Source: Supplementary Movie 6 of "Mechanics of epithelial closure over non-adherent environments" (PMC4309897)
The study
The authors print fibronectin patterns that leave areas without matrix, block those areas with a polymer cells cannot stick to (Pluronics), seed sheets of human keratinocytes (HaCaT) around them, and film how the sheet behaves at such gaps. They vary gap size and shape, cell type, cell junctions and contractility.

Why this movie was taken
It belongs to the tests of gap geometry. Instead of a circle, the non-adhesive gap has four corners joined by sides that bulge into the gap, so the curvature of its outline differs from place to place. The cells are HaCaT with no treatment mentioned. Single panel: phase contrast in grey, with the fibronectin-printed area overlaid in red; the dark four-cornered area in the middle is the non-adhesive gap. Cells were seeded at high density, left 1–2 h to attach, and floating cells washed off before imaging. The printed clock runs from 00:00 to 31:20 h; 95 frames, so about 20 min apart. Scale bar 50 µm.

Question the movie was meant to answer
How does the edge of the cell sheet behave over time at the different parts of a gap whose outline varies in curvature?

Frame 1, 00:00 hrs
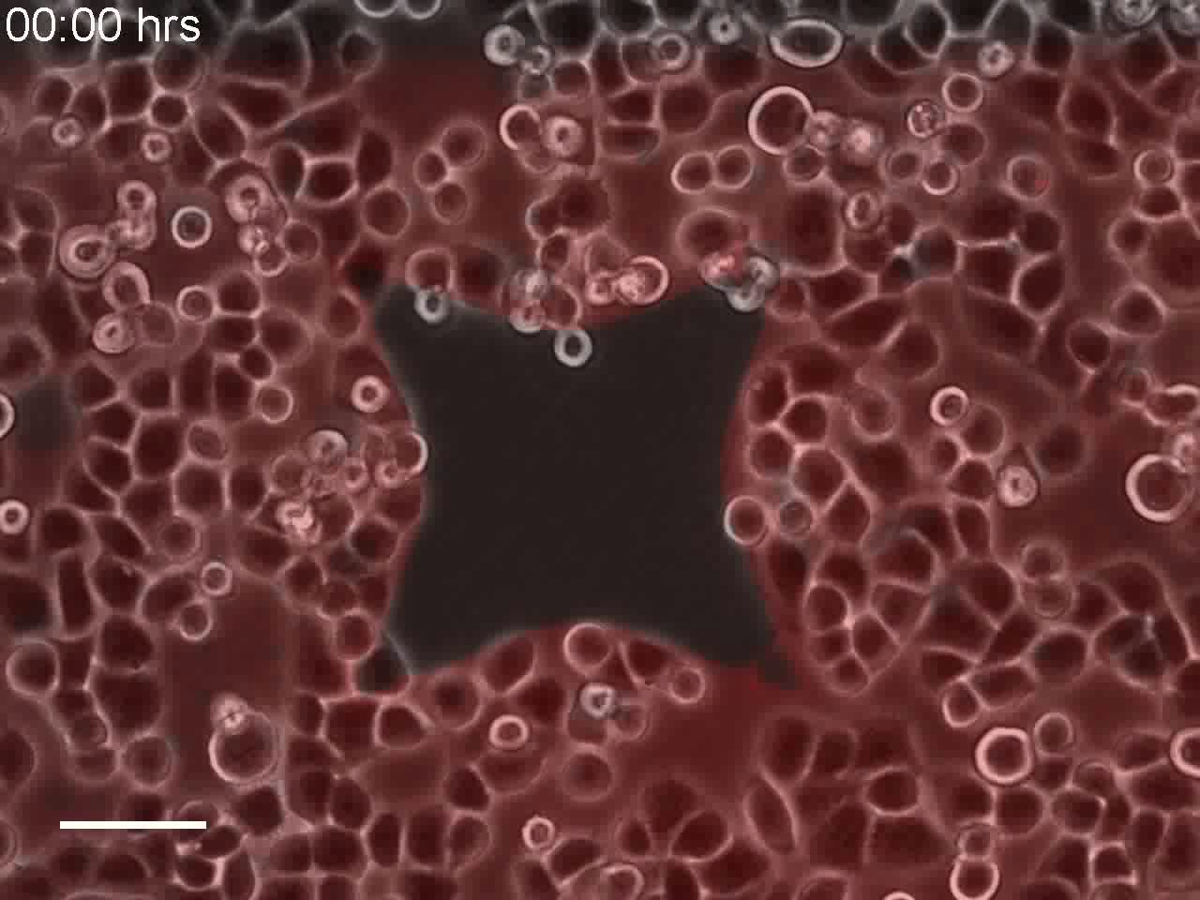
HaCaT keratinocytes form an epithelial sheet in which cadherin junctions couple neighbouring actomyosin networks and integrins grip the fibronectin. Such sheets usually close gaps in two ways: edge cells crawl on lamellipodia, which needs matrix, or a contractile actin cable running from cell to cell along the margin tightens like a purse string. The Pluronics-blocked gap denies the cells a foothold, so any advance over it must come from cells suspended from their neighbours.

Cable tension acts according to curvature. At the four corners, where tissue wraps around the gap, it should pull the edge into the gap; along the sides, where tissue bulges inward, it should pull the edge back. The experiment tests whether the edge behaves this way. Neither cable nor forces are visible in phase contrast.

For now the sheet is still assembling. Many cells have spread and meet in cobblestone groups with bright shared borders, but bare fibronectin remains between groups, notably above the gap and beyond one lower corner. Rounded, refractile cells are probably unspread, loosely attached or dying; some could be dividing. The margin is therefore discontinuous and largely follows the print. The gap is essentially empty, with only a few round cells overlapping its rim, so bridging has barely begun, if at all.

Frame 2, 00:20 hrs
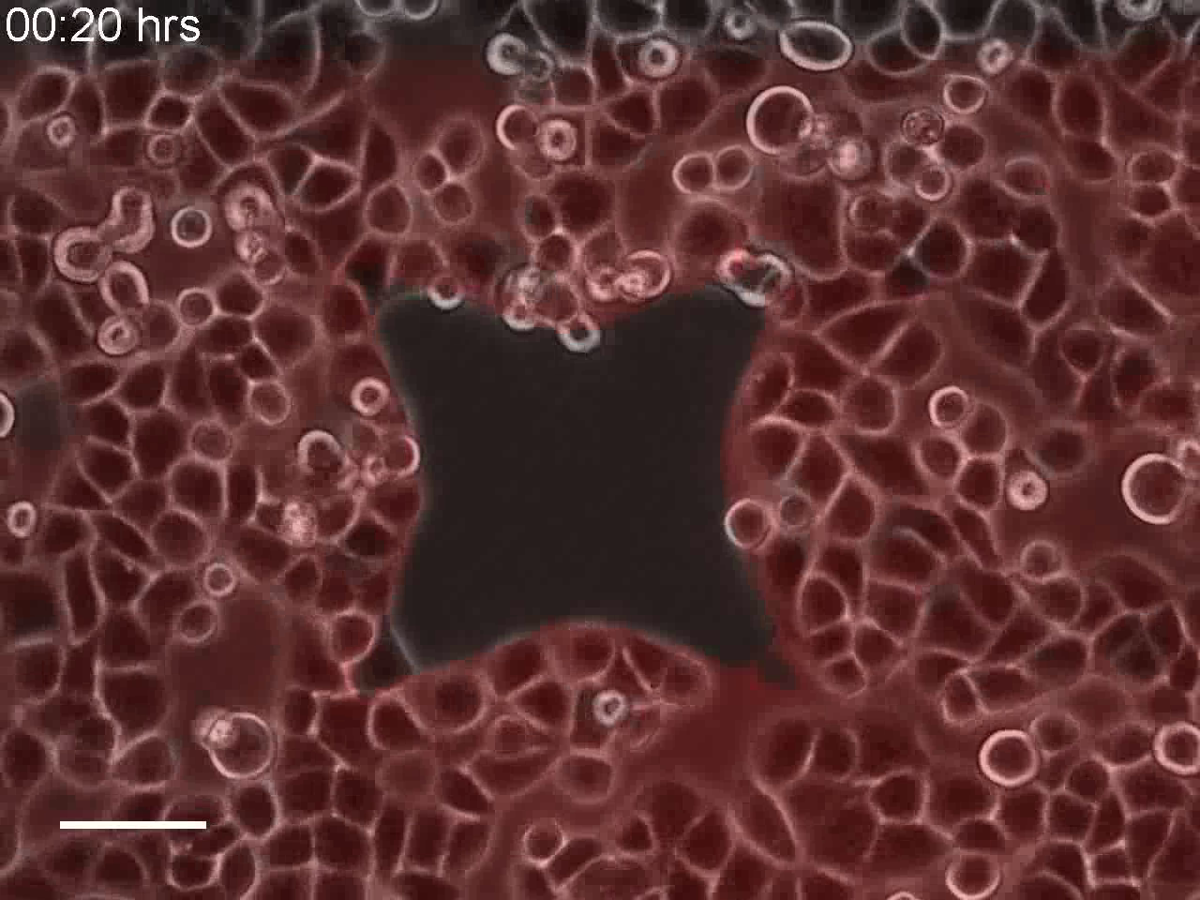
The keratinocytes are still building the sheet, mainly by spreading on fibronectin and tightening contacts with their neighbours. Beside the gap, several rounded cells have become larger and more angular, with straighter shared borders. Along the lower side, rounded cells have flattened into a more continuous row that follows the inward-bulging print. Integrin-driven spreading and maturing cadherin junctions probably underlie this, joining separate cells into tissue that can carry tension.

The lower-left corner refines the earlier note: a bright cell edge already cut across its tip at the start and still does, with unprinted surface behind it. This suggests a small bridge held by neighbours on the two adjoining sides, although cells may simply have settled and spread across so narrow a tip. The upper-left tip looks similarly covered. The opposite lower corner still borders bare fibronectin, so cells there probably cannot yet form a span. The sides have not measurably advanced or retreated.

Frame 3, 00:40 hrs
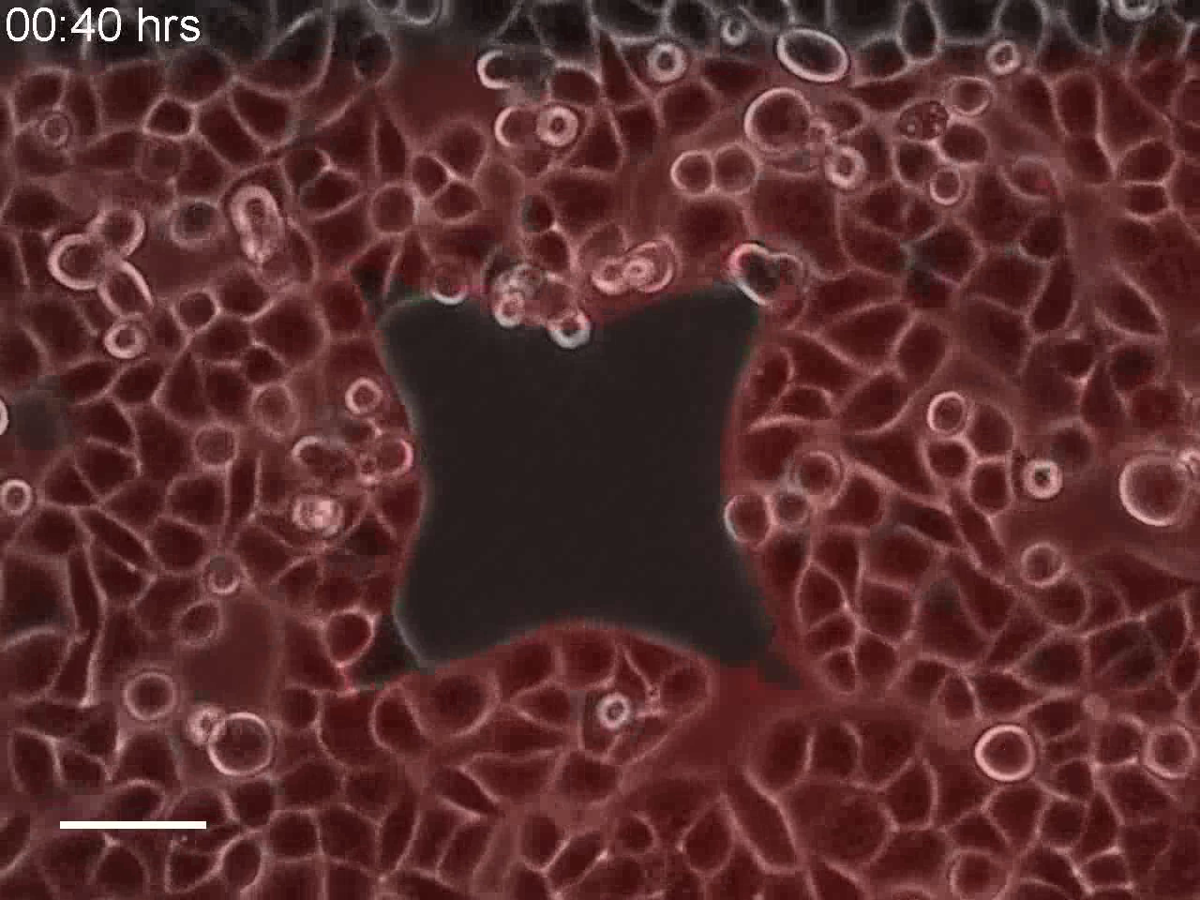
The keratinocytes are still consolidating the sheet, and the gap's sides have not visibly advanced or pulled back. Cells continue to flatten and reshape against one another: along the lower side they broaden and their shared borders straighten, and left of the gap several become longer and more angular. This is probably continued integrin-based spreading plus junctional tension, but bare fibronectin persists left of the gap and beyond the lower-right corner, so the tissue is not yet mechanically continuous.

Some cells are rounding rather than spreading. Well to the left of the lower-left corner, a smooth, round cell now sits where a flattened one lay 20 minutes ago. Mitotic rounding is a good candidate, although detachment or a loose cell settling on top would look similar, and no division is seen.

The span across the lower-left tip persists. Its free edge may have shifted slightly into the gap, but too little to call closure. Its stability suggests neighbours on the two sides support it.

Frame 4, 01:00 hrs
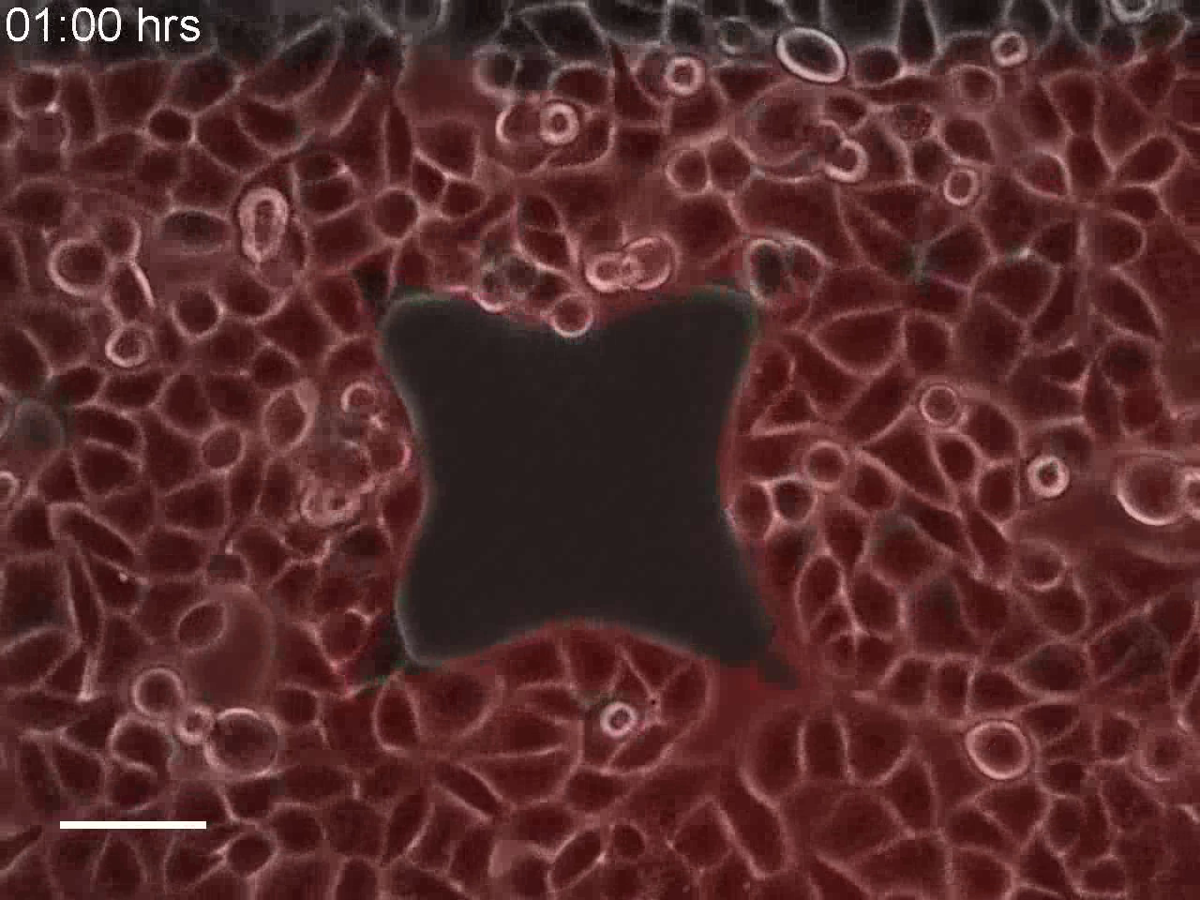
The keratinocytes at the gap's rim are settling into the sheet, while the side margins hold their position. At the upper-right corner, bright cells that overhung the gap have lost their halo, flattened and drawn back from it, leaving a smooth curved edge across the corner. Part of this cluster lies over the unprinted tip, so the tip may now be covered, as at both left corners. Neighbours gripping fibronectin on the adjoining sides probably support it, though simple settling could look the same. On the right side, a round cell that protruded over the rim has also flattened back in line with the margin, as expected when integrins find matrix only on one side.

Above the gap, a large round cell has spread, and left of the lower-left corner a thin, broad cell front seems to be extending over bare fibronectin. The lower-right corner still borders an open patch. The suspected mitotic cell remains round and undivided, so its identity stays unresolved.

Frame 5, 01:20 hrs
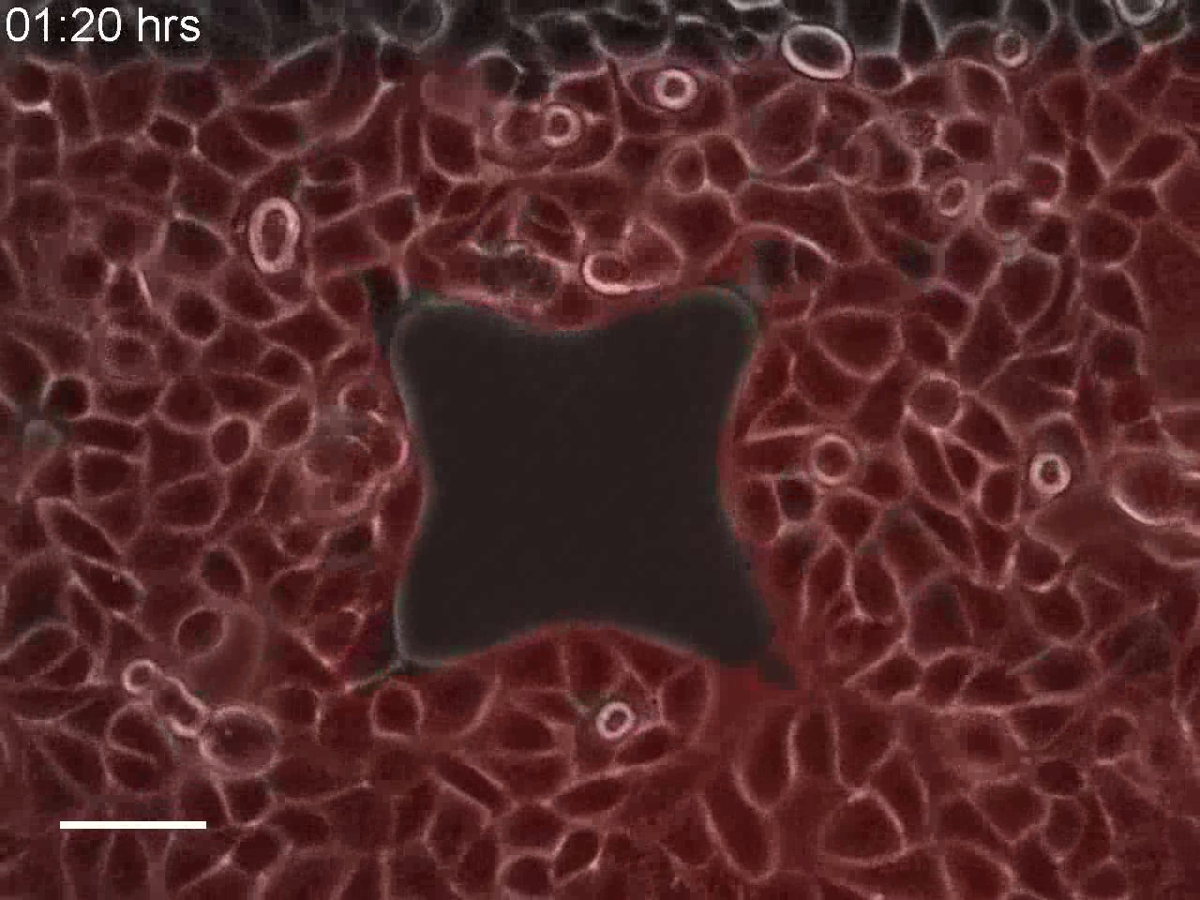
The sheet is sealing its rim, and at one corner the free edge now appears to advance over non-adhesive ground. At the upper-left corner the smooth curved margin lies about 6 µm further into the gap, with more unprinted surface behind it. That direction fits tension along a concave edge, whether from an actin cable or a stretched cell border, but one step cannot separate contraction from continued cell spreading. The two other spanned corners hold, while the lower-right tip, beside bare fibronectin, still has no visible span.

The inward-bulging sides stay close to the print. On the upper side, the round cell that overhung the rim is gone from there, having merged into the margin or detached, and the border is smoother.

Within the sheet, cells continue to spread: right of the gap, a round cell has lost its halo, broadened and fitted among its neighbours. At the lower left, a large round cell is flattening in the same way. Beside it, the suspected mitotic cell has been replaced by a smaller ring next to a bright, elongated profile. That could be division, but blebbing, or loose cells shifting and settling, would look similar.

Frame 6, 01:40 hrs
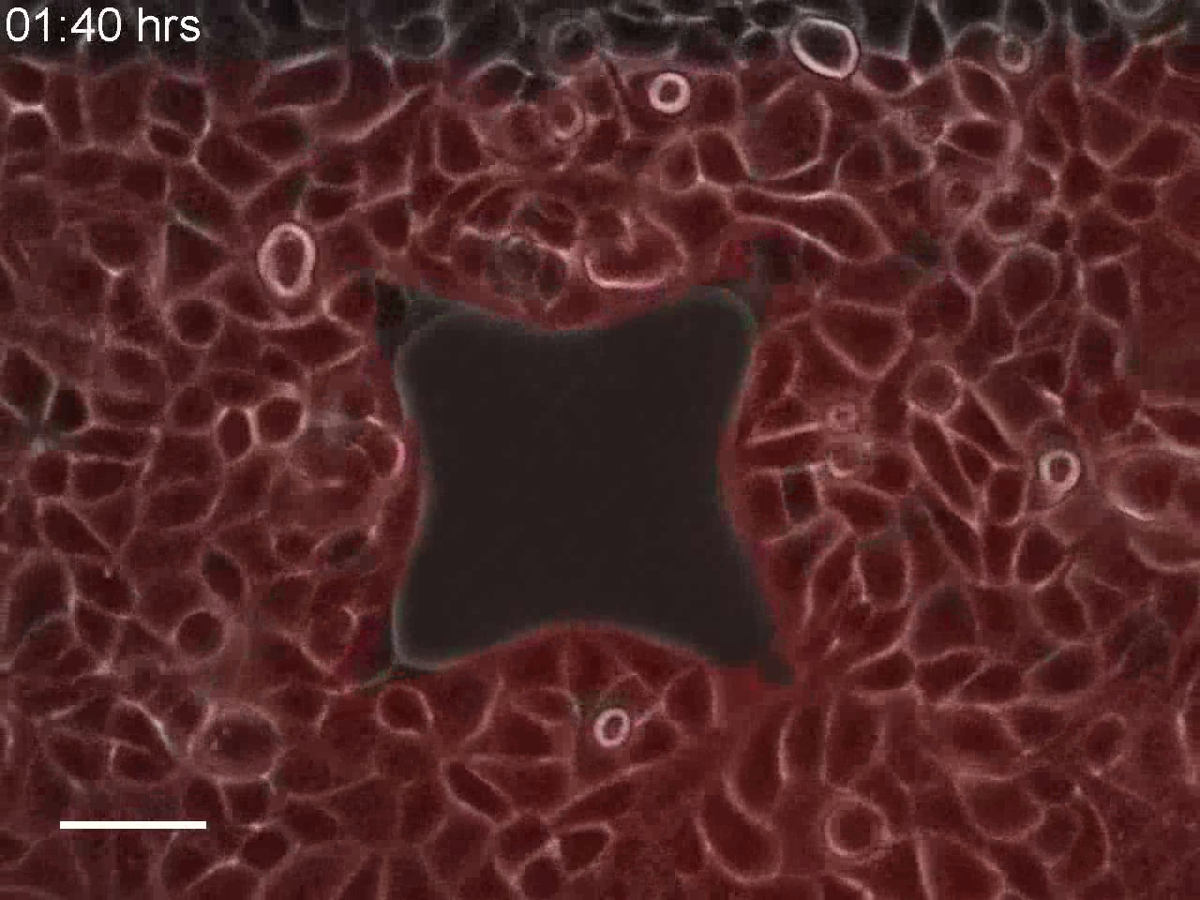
The keratinocytes keep packing into a continuous sheet, while one corner edge keeps creeping inward and the rest of the outline holds. The free edge at the upper-left corner lies about another 6 µm in, the same direction and pace as in the previous 20 minutes, so an advance over the non-adhesive tip is now credible. Tension along this concave edge would do this, but continued spreading of the spanning cells could too. The other two spans hold, and the inward-bulging sides remain on the print.

The lower-right tip still has no clear span. A pale patch of apparently bare fibronectin beside it is narrowing as cells along the lower side fit together, probably building the anchored neighbours a bridge would need.

Right of the gap, a single round, refractile cell has been replaced by two smaller rounded profiles side by side. Division is plausible, but their unequal sizes also allow blebbing or partial spreading. In the lower left, the small ring and elongated profile that replaced the mitotic suspect are no longer recognisable, having spread or washed away, so no division is confirmed. The large cell beside them keeps flattening.

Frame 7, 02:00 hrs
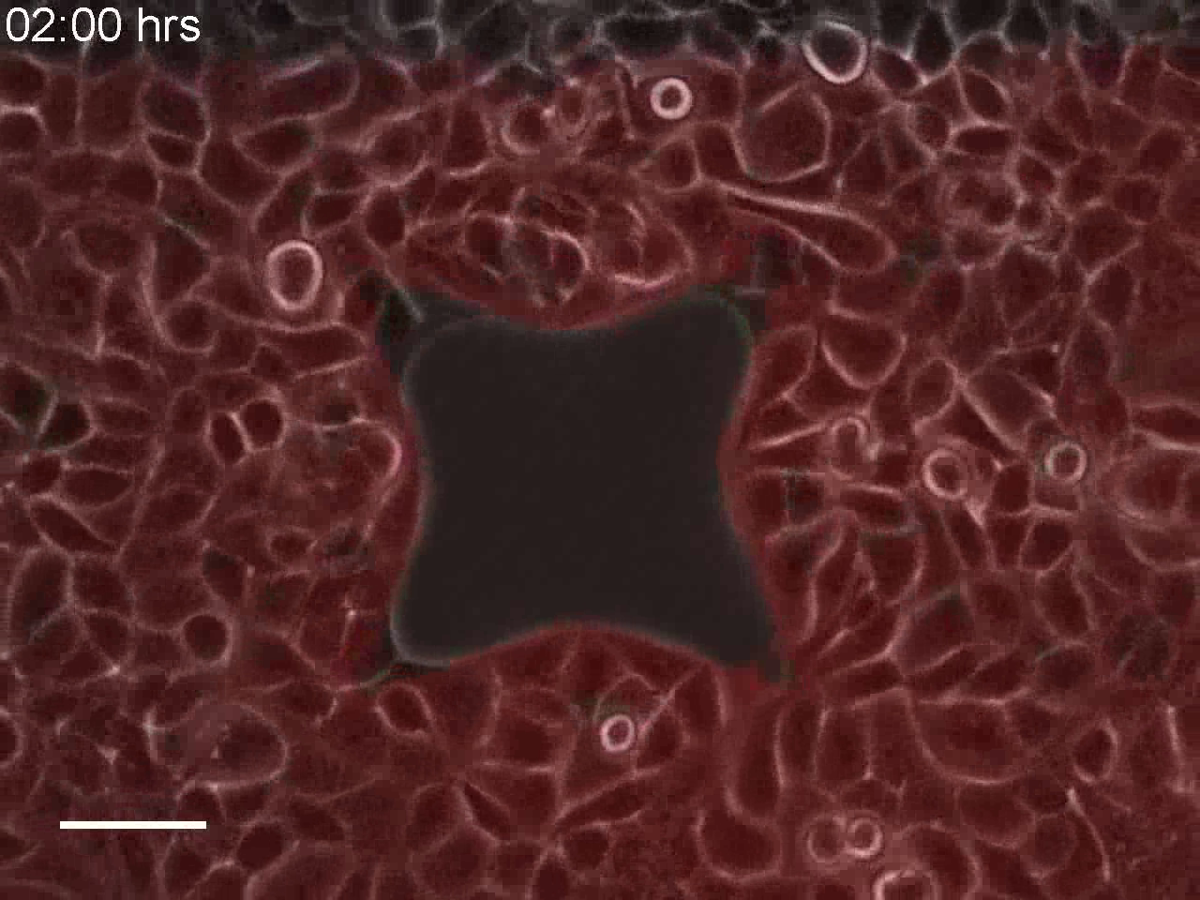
The sheet advances again at a rounded corner while its inward-bulging sides stay on the print, so the expected difference between concave and convex edges is beginning to show. At the upper-left corner the free edge lies about 4 µm further in, the third step in a row in the same direction. The upper-right edge may be starting to follow, by about 3 µm. A bright line crosses the covered upper-left tip behind the rim, probably a cell border or fold in the suspended tissue. The lower-left span holds, and the lower-right tip still has no clear span.

Within the sheet, cells keep rearranging. Above the upper-right corner an elongated cell has narrowed to a thin tail behind a rounded body, as a migrating or squeezed cell would. Near the bottom, right of centre, one smooth round cell has given way to two similar-sized rounded profiles, a good division candidate. Right of the gap, the earlier pair is now a single hooked profile, weakening that division reading. At the lower left, the large cell has broadened further into the space beside it, as a spreading cell would.

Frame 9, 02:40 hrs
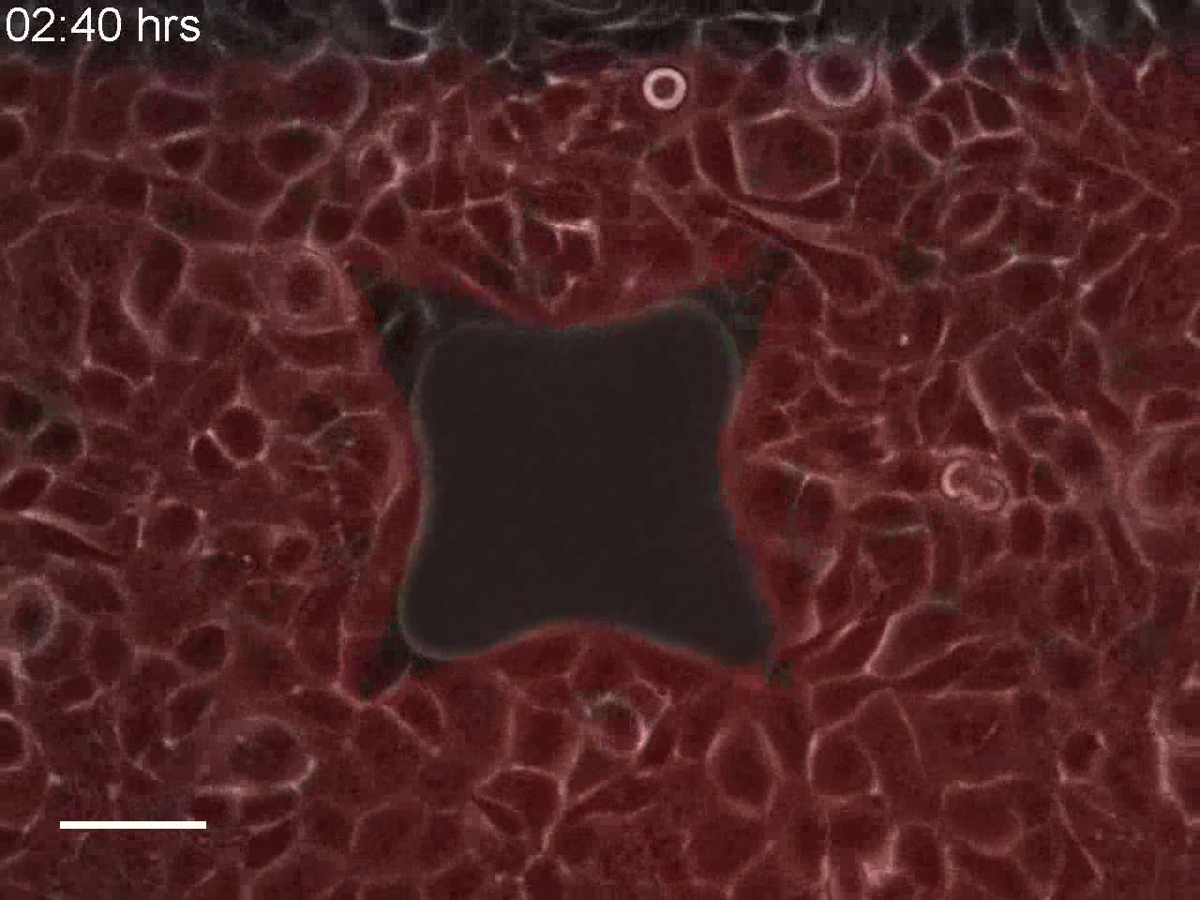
The sheet is now creeping over non-adhesive ground at three corners, while its inward-bulging sides stay close to the print. The free edges at both upper corners have advanced by a few micrometres over successive frames, with a smaller shift at the lower left, leaving broader areas of suspended tissue behind smooth arcs. Repetition at separate corners makes contraction along concave edges more credible. A multicellular actin cable is a likely source, although cell spreading from the adhesive rim could contribute. The lower-right corner remains sharp and without clear advance, so proximity between its flanks alone has not produced a comparable span.

The surrounding sheet is also flattening: the bright cell above the upper-left corner has lost most of its halo and joined its neighbours, probably improving mechanical continuity. The paired round cells near the bottom are no longer distinguishable, so their suggested division remains unproven. Right of the gap, another round cell has become two-lobed, consistent with division or blebbing.

